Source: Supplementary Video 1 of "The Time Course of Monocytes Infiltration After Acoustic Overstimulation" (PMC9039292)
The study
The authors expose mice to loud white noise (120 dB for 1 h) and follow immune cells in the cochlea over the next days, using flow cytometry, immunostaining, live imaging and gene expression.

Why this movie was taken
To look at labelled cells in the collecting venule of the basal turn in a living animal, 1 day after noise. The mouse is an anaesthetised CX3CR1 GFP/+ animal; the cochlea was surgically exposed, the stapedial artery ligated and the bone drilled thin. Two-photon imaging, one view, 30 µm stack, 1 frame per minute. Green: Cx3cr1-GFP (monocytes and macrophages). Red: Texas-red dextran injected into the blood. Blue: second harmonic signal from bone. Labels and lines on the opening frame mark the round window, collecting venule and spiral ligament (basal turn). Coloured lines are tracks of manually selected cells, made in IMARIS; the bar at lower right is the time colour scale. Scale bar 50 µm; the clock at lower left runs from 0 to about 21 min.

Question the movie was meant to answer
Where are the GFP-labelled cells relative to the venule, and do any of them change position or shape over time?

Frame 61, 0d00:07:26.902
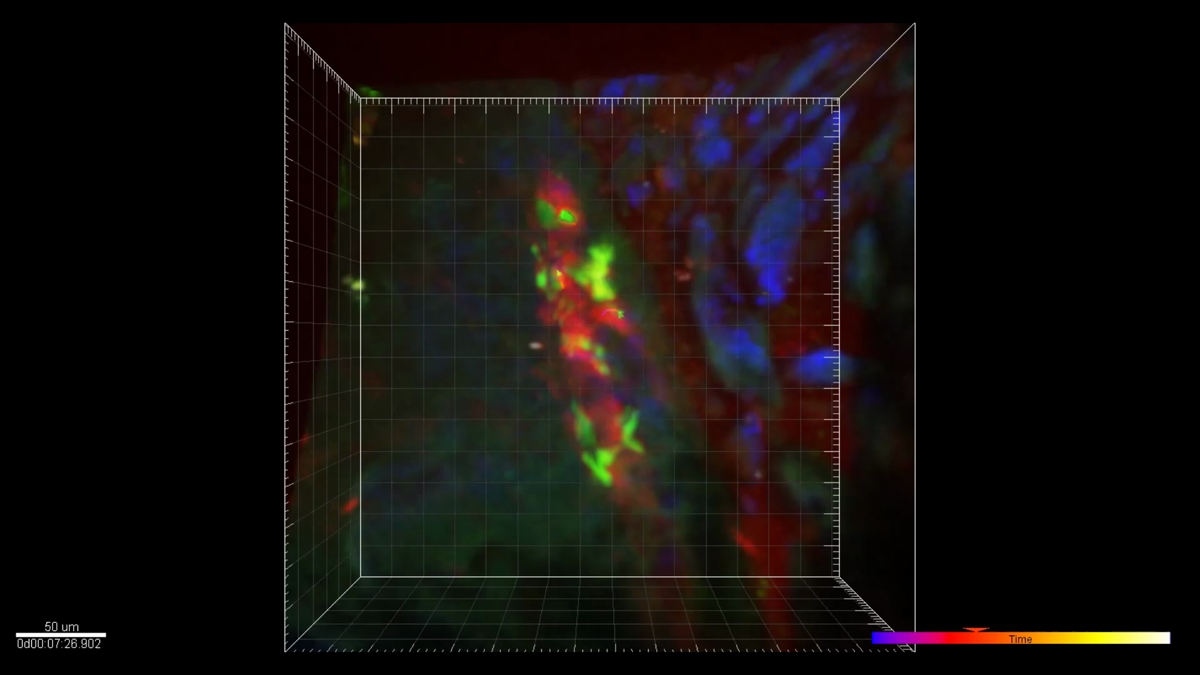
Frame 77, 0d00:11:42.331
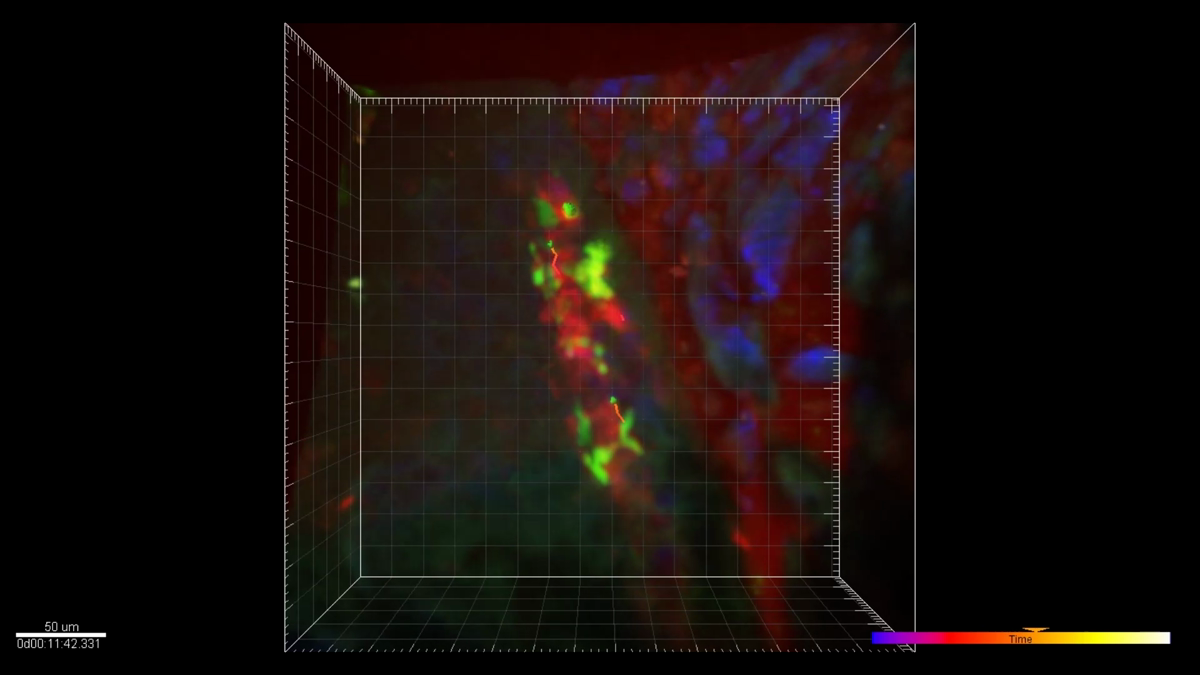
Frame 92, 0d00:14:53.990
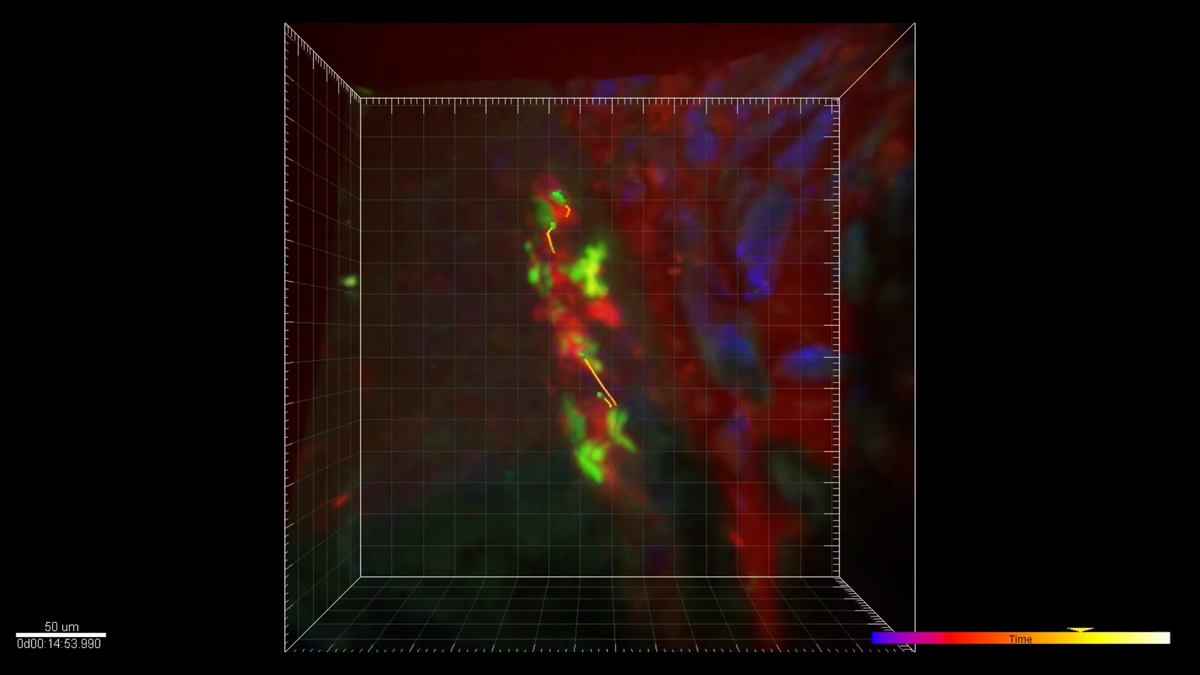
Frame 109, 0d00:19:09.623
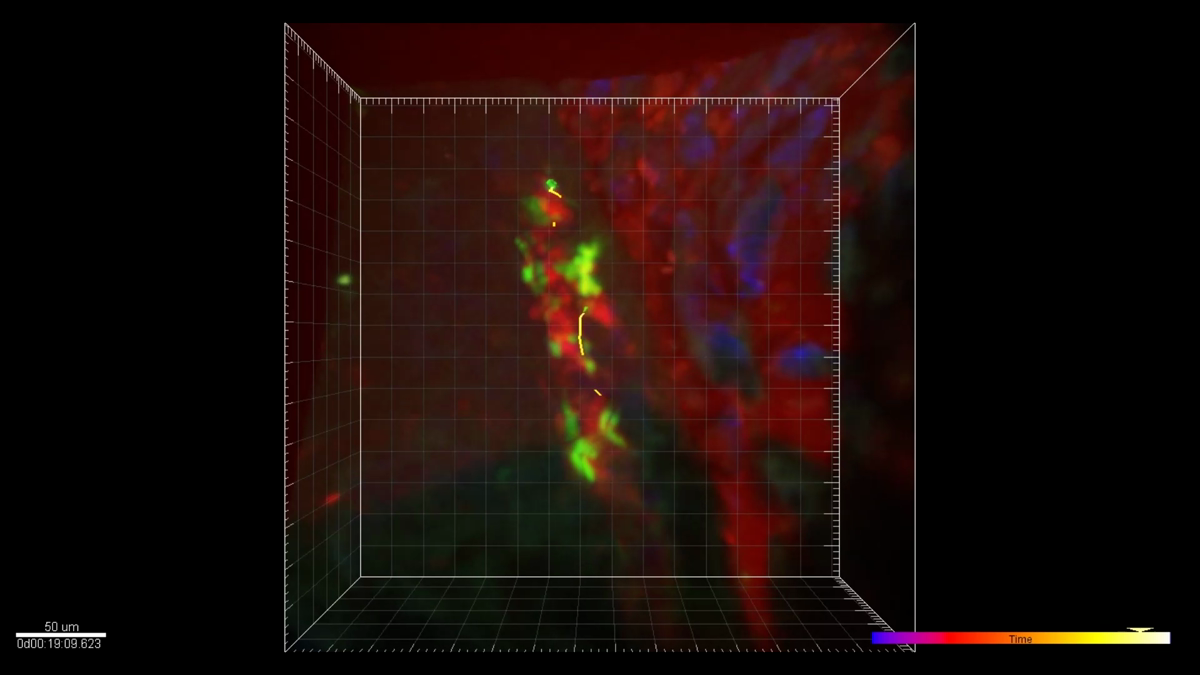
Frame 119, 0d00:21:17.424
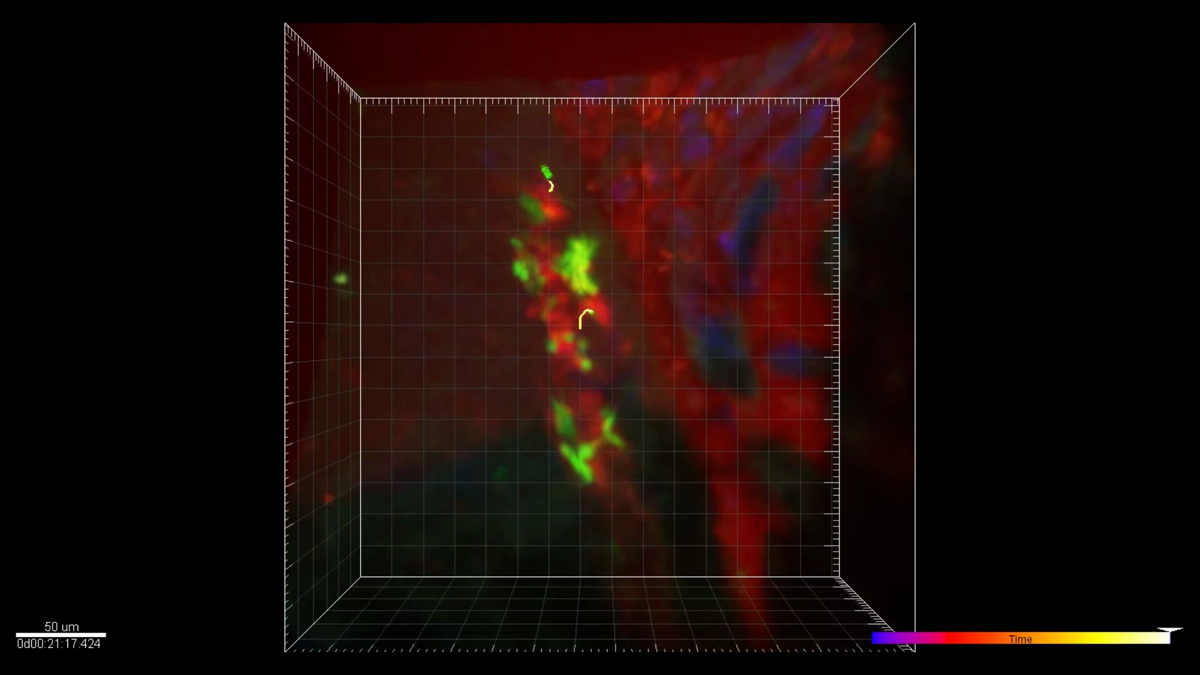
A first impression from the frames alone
A dextran-poor sleeve stays beside the venule while the ligament beyond it fills. Seen: dextran signal climbs strongly across the spiral ligament, but a darker strip along the adjacent venule margin lags behind to the end. Inference: if this venule were the main leak, tissue next to its wall should fill first. The source is therefore more likely other ligament vessels or fluid from outside, with a connective-tissue, bony or cellular sheath limiting entry beside the venule. Uncertain: the strip may lie at another depth or be thin bone, and the display is a 30 µm projection. The earlier notes described the rise as 'around the venule' and did not use this spatial pattern.

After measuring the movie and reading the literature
Injected dye fills ligament, less beside the vein
In one living mouse ear a day after loud noise, a blood-borne dye brightened the spiral ligament much more than the strip beside a neighbouring vein, but that strip changed about as little as the tissue on the vein's other side, so a special sheath is not needed to explain it.

The darker strip is real in the one movie available. Over 21 minutes red dextran signal rose less in the strip beside the venule than in the adjoining ligament in 31 of 31 bins along the vessel, with medians of 17 and 52 display units. These bins are neighbouring pieces of one vessel in one animal. The rise increases away from the venule wall, and the venule is flat where unsaturated. That speaks against this stretch of wall as the main source, in this projection.

A sheath special to the strip is not supported. Tissue just outside the venule's opposite wall is a built-in comparison. The strip was lower there in only 14 of 31 bins, and within 10 units in 24. The median red edge keeps its place at 66-69 px from the venule axis and lies about 1 µm from the authors' own ligament line, though single bins scatter. The simplest picture is one compartment, the ligament, gaining dye, with a vein lying beside it. Within the ligament, dye avoids bone patches.

Some measurements go the other way. On the opposite side, tissue near the vessel rose less than tissue farther off in 23 of 31 bins, and the strip rose less than the far field in 18, mostly in the middle region. A weak zone around the vessel on both sides is therefore possible, although fading vessel glow would look the same. The strip ends brighter in red than the far field in 30 of 31 bins, so it is poor in dye only compared with the ligament. The red edge did not follow the starting green edge bin by bin. Background green falls to 60% in the strip and 70% in the ligament, which can mask a small gain.

The cause is untested. The ligament fills almost at once along its length, so no source shows. The bone had been drilled, and the group's method paper warns about cortical vessels. Loosened ligament vessels after noise are the biological alternative. Raw single planes, sections and a sham-noise animal are needed and are not available; depth remains open.

I viewed all five figures and Supplementary Figure 3; none shows this experiment, and the text passages read use dextran only as a vessel label. The nearest paper opened, PMC7806478, already proposes looser ligament vessels in LPS inflammation. What is left as new is a single example of dye brightening ligament and not the venule's surroundings after noise.

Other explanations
Source of the dye (compatible with the best explanation):
1. Surgical or bath source: dye from opened cortical vessels or fluid. About 45%. For: smooth red haze with a straight oblique border, ligament fills nearly at once along its length, bone drilled, method paper warns of disrupted cortical vessels and uses a fluid dam. Against: no bleeding point seen.
2. Loosened ligament capillaries after noise. About 30%. For: tracer leak after noise in guinea pig. Against: no control, no source capillaries resolved.
Alternatives to it:
3. Depth or clarity drift as main cause of the red rise. About 20%. For: blue and green fall by about a third to two thirds. Against: SHG pattern correlation 0.85-0.98, GFP 0.84-0.95.
4. A true sheath around the venule limiting dye. About 15%. For: low rise at the wall, and 23 of 31 opposite-side bins lower near than far. Against: in the lower region the far field gains nothing either (-5), and fading vessel glow explains a low net rise near the wall.
5. The venule is the main leak. About 5% for this view. Against: gradient runs the wrong way. Another depth or a part outside the field is not excluded.

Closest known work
Nearest: PMC7806478 (passages opened), same group and live method, 70 kDa dextran; separates cortical, ligament and strial vessels and proposes that after LPS the blood-perilymph barrier (ligament vessels) loosens while the blood-endolymph barrier stays tight, based on neutrophils. Left as new: a minute-by-minute rise of dye in the ligament against little beside a collecting venule, after noise, in one animal.
PMC4299297 (passages opened): lanthanum leak after noise in guinea pig, fixed tissue.
PMC10771554 (passages opened): 70 kDa dextran leaves strial vessels up to 6 h after milder sound.
PMC10937559 (passages opened): review; perilymph bathes the ligament, capillary beds differ.
PMC4390612, PMC5535263 (passages opened): two-photon cochlear imaging; no such pattern in passages read.
Seven searches gave no map of dextran entry relative to the collecting venule.

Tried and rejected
Advancing front from the venule or along the ligament: median edge fixed, band half-times within about one time point except the dim last bin. Drift as cause of the strip: two alignments agree within about 3 px. A strip special to the ligament side: lower than matched opposite tissue in only 14 of 31 bins. A green-edge match bin by bin: failed (rho -0.08). Fits of strip red as delayed ligament plus fading background: unstable, lags of 2-4 time points not used as evidence. My first version leaned on a non-significant p value (0.52) that mixed opposite signs along the vessel; replaced by the matched count.

